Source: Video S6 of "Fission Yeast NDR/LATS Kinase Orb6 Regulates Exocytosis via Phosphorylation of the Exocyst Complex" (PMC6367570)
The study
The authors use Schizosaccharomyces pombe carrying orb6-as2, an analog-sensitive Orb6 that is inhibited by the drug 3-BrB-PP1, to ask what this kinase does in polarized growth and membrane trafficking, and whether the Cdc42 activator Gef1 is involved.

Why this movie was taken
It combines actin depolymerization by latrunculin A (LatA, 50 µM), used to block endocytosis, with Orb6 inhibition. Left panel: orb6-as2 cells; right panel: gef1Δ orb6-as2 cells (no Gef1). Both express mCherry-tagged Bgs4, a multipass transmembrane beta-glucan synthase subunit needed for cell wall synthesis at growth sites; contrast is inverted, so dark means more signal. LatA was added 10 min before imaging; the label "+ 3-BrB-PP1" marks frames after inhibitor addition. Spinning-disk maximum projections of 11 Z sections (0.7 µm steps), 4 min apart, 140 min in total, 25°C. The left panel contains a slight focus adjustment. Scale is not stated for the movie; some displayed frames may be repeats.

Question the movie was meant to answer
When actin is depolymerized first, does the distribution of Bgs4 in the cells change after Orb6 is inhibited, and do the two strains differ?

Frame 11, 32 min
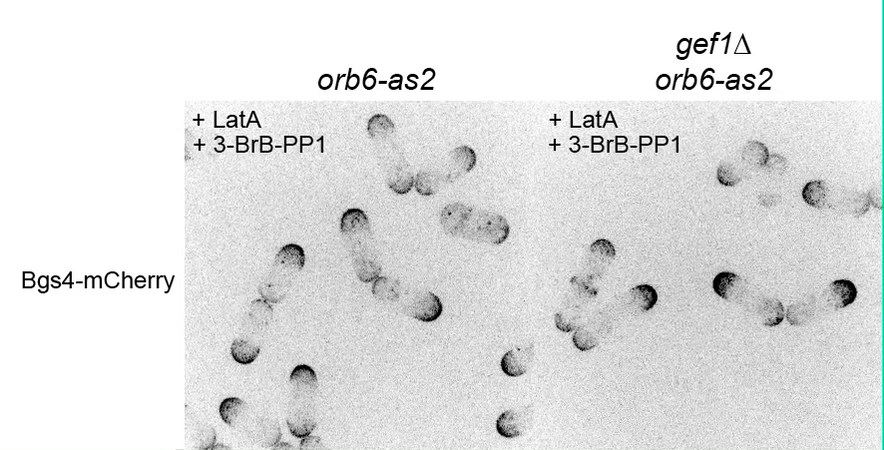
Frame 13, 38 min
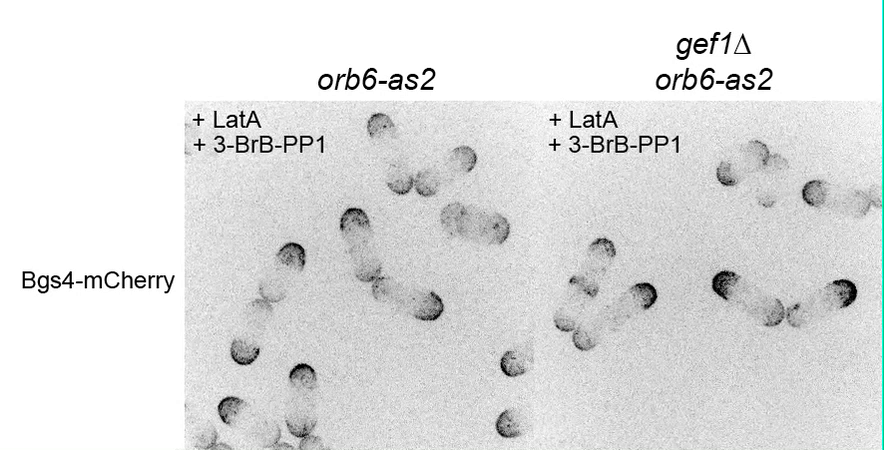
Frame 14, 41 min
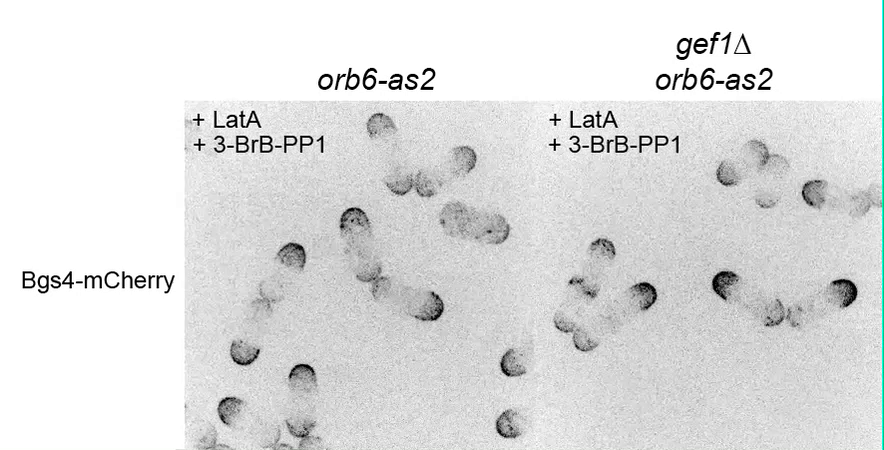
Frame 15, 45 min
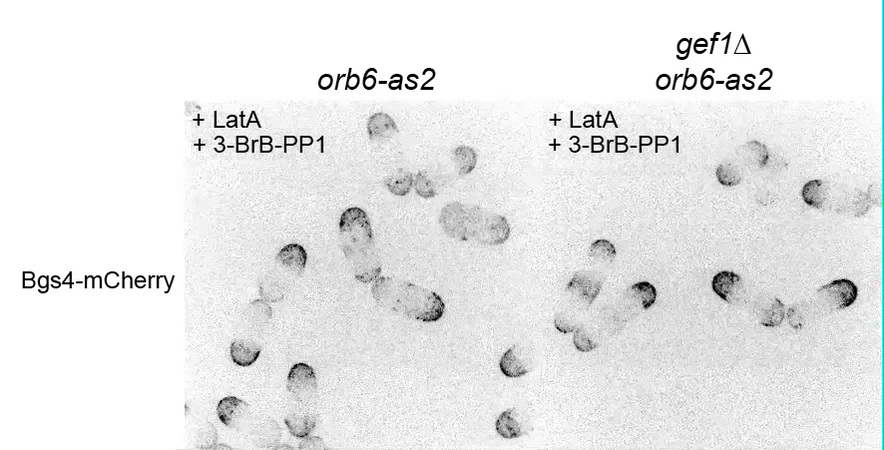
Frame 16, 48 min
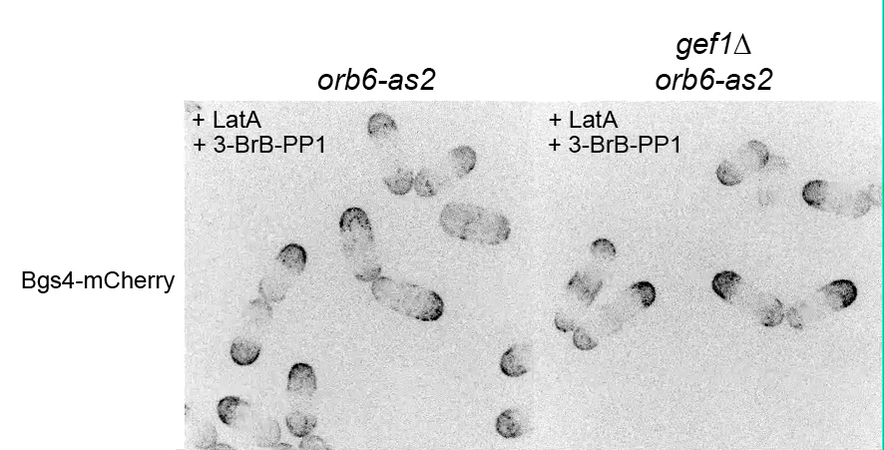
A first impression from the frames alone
Bgs4 caps keep sharp, immobile edges beside bare membrane for the whole treatment, as if confined by a boundary. Seen: in the left pair the cap ends abruptly against a pale zone and stays confined. In the upper cell the cap runs farther down one flank and stops at nearly the same place from about 92 to 140 min; the lower sister's cap ends along an almost straight transverse edge, clearest at 111-121 min. Established: LatA stops endocytic corralling, so a freely diffusing membrane protein should blur its edge. Inference: Bgs4 at tips may be immobilized by attachment to nascent glucan, by clustering, or by a boundary such as cortical ER contacts or a wall scar. Endocytosis would then be needed to remove a pool that cannot otherwise leave, which links to why Orb6 loss empties tips only when actin is intact. The neighbouring sisters and the gef1Δ mid-cell zone look more permissive, so confinement is local.

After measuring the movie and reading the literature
Wall-building enzyme spreads very slowly without recycling
When actin is dissolved and the kinase Orb6 is switched off, a wall-making enzyme stays as a cap at the ends of fission yeast cells for almost two hours, spreading only slowly along the membrane, as expected because other membrane proteins of this yeast are known to be nearly immobile; no fence is needed.

First the limits. The claim that Bgs4 is immobile or fenced needs FRAP and single focal planes; neither exists here. Latrunculin alone cannot be judged because frames 1-10 are nearly all repeats.

Fission yeast keep the glucan synthase Bgs4 at their ends by delivering it there and taking it back by endocytosis. Here latrunculin removes the actin needed for endocytosis and Orb6 inhibition impairs secretion. The first reader saw caps with sharp, fixed edges in one pair of cells and proposed a boundary or an anchor.

Cap persistence is real: 9 of 9 measured cells, in both strains, keep tips brighter than sides to the end. Median edge position and width barely change (18 to 19 px; 7.5 px at both times). Fitting diffusion to 16 flanks of 8 cells gives an effective coefficient below 1e-3 µm2/s in 16 of 16 under six fit settings, and below 1e-4 in 9 to 14 of 16. The fit recovers known blur over that range.

Strict immobility does not hold. Only 10 of 16 edges stay within 3 px, 5 of 16 broaden by more than 3 px (4 in the gef1Δ pair), and tip/side contrast falls in 8 of 9 cells. A mid-cell band in gef1Δ widens from 9 to 28 px by frame 25 and then nearly stops, gaining about 19% signal. I cannot say whether diffusion or delivery widens it. In the pair named by the reader, the stop from 92 min coincides with a focus change, and the straight edge has no sharp step in raw rows and lies near a compression block boundary. Confinement is not special to that pair.

Without latrunculin, most caps fade after Orb6 inhibition in the two other Bgs4 movies and in Fig. 2. The paper reports that latrunculin keeps Bgs4 at tips for at least two hours and shows a bounded cap in Fig. 3A. It also states that the unrelated protein Psy1 is not highly mobile, and a bleached edge in it stays sharp for 20 min after Orb6 inhibition. Others found a Psy1-anchored Cdc42 almost immobile at cell sides, and Bgs1 staying at poles for three hours in latrunculin, as reported earlier for Bgs4.

So the premise that a membrane protein should quickly blur is wrong for this membrane. Slow spreading is seen; its cause is untested. A fence is not needed and glucan anchoring is not shown. That endocytosis clears the tip is the authors' own conclusion. What remains new is a rough upper bound on Bgs4 spreading.

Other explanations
1. Specific anchoring of Bgs4 to nascent glucan or clusters as the main cause: about 10%. For: patchy caps; wall-making enzyme. Against: unrelated Psy1 is also slow, so it is not required; some edges relax. Not separable here.
2. Discrete boundary (cortical ER, wall scar): about 4%. For: abrupt edges in some flanks; the gef1Δ band stops widening at about 28-30 px. Against: edges shift differently on the two flanks, 5 of 16 broaden, cap interiors remain graded and patchy, and the straight line may be compression. ER and wall were not imaged.
3. Edge held by continuing delivery: about 6%. For: the gef1Δ band gains about 19% signal, so some delivery may persist there. Against: left-pair totals are flat; Orb6 inhibition blocks acid phosphatase secretion.
4. Artefact: rejected for cap persistence; plausible for the straight edge and the 92-min onset.

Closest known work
Nearest: PMC11326927 (opened): Bgs1 stays at growing poles for at least 3 h in LatA, 'as reported for Bgs4' (Cortés 2005, itself not opened), while sterols disperse. Same: persistence without F-actin. Differs: no Orb6 inhibition and no edge measure in the passages read.
PMC4383620 (opened): Cdc42 with the Psy1 transmembrane domain almost immobile at cell sides, similar to Psy1; not Bgs4.
PMC6367570 (source, opened): same persistence, and low Psy1 mobility.
PMC11437197 (opened): models low-mobility membrane proteins, D 1e-3 µm2/s assumed for a slow GAP.
PMC4985162 (abstract only): endocytosis retrieves components before they diffuse away.
Left as new: only a rough upper bound on Bgs4 spreading, from 8 cells.

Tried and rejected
Sigmoid fits to width-averaged profiles were unstable. The first blur fit allowed free shift, gain and offset; 4 of 16 fits hit the shift limit and the offset could hide a rapidly spreading fraction. Repeated without offset, without shift, and from frames 11-12: medians rose up to fourfold but every flank stayed below 1e-3. Bottom cell excluded because spots dominate its late edge (50% edge jumps 19-21 px). Absolute-threshold extents are noisy at low thresholds. Modulo-16 compression test equivocal. The gef1Δ band is the visible widening case: 9 to 30 px.

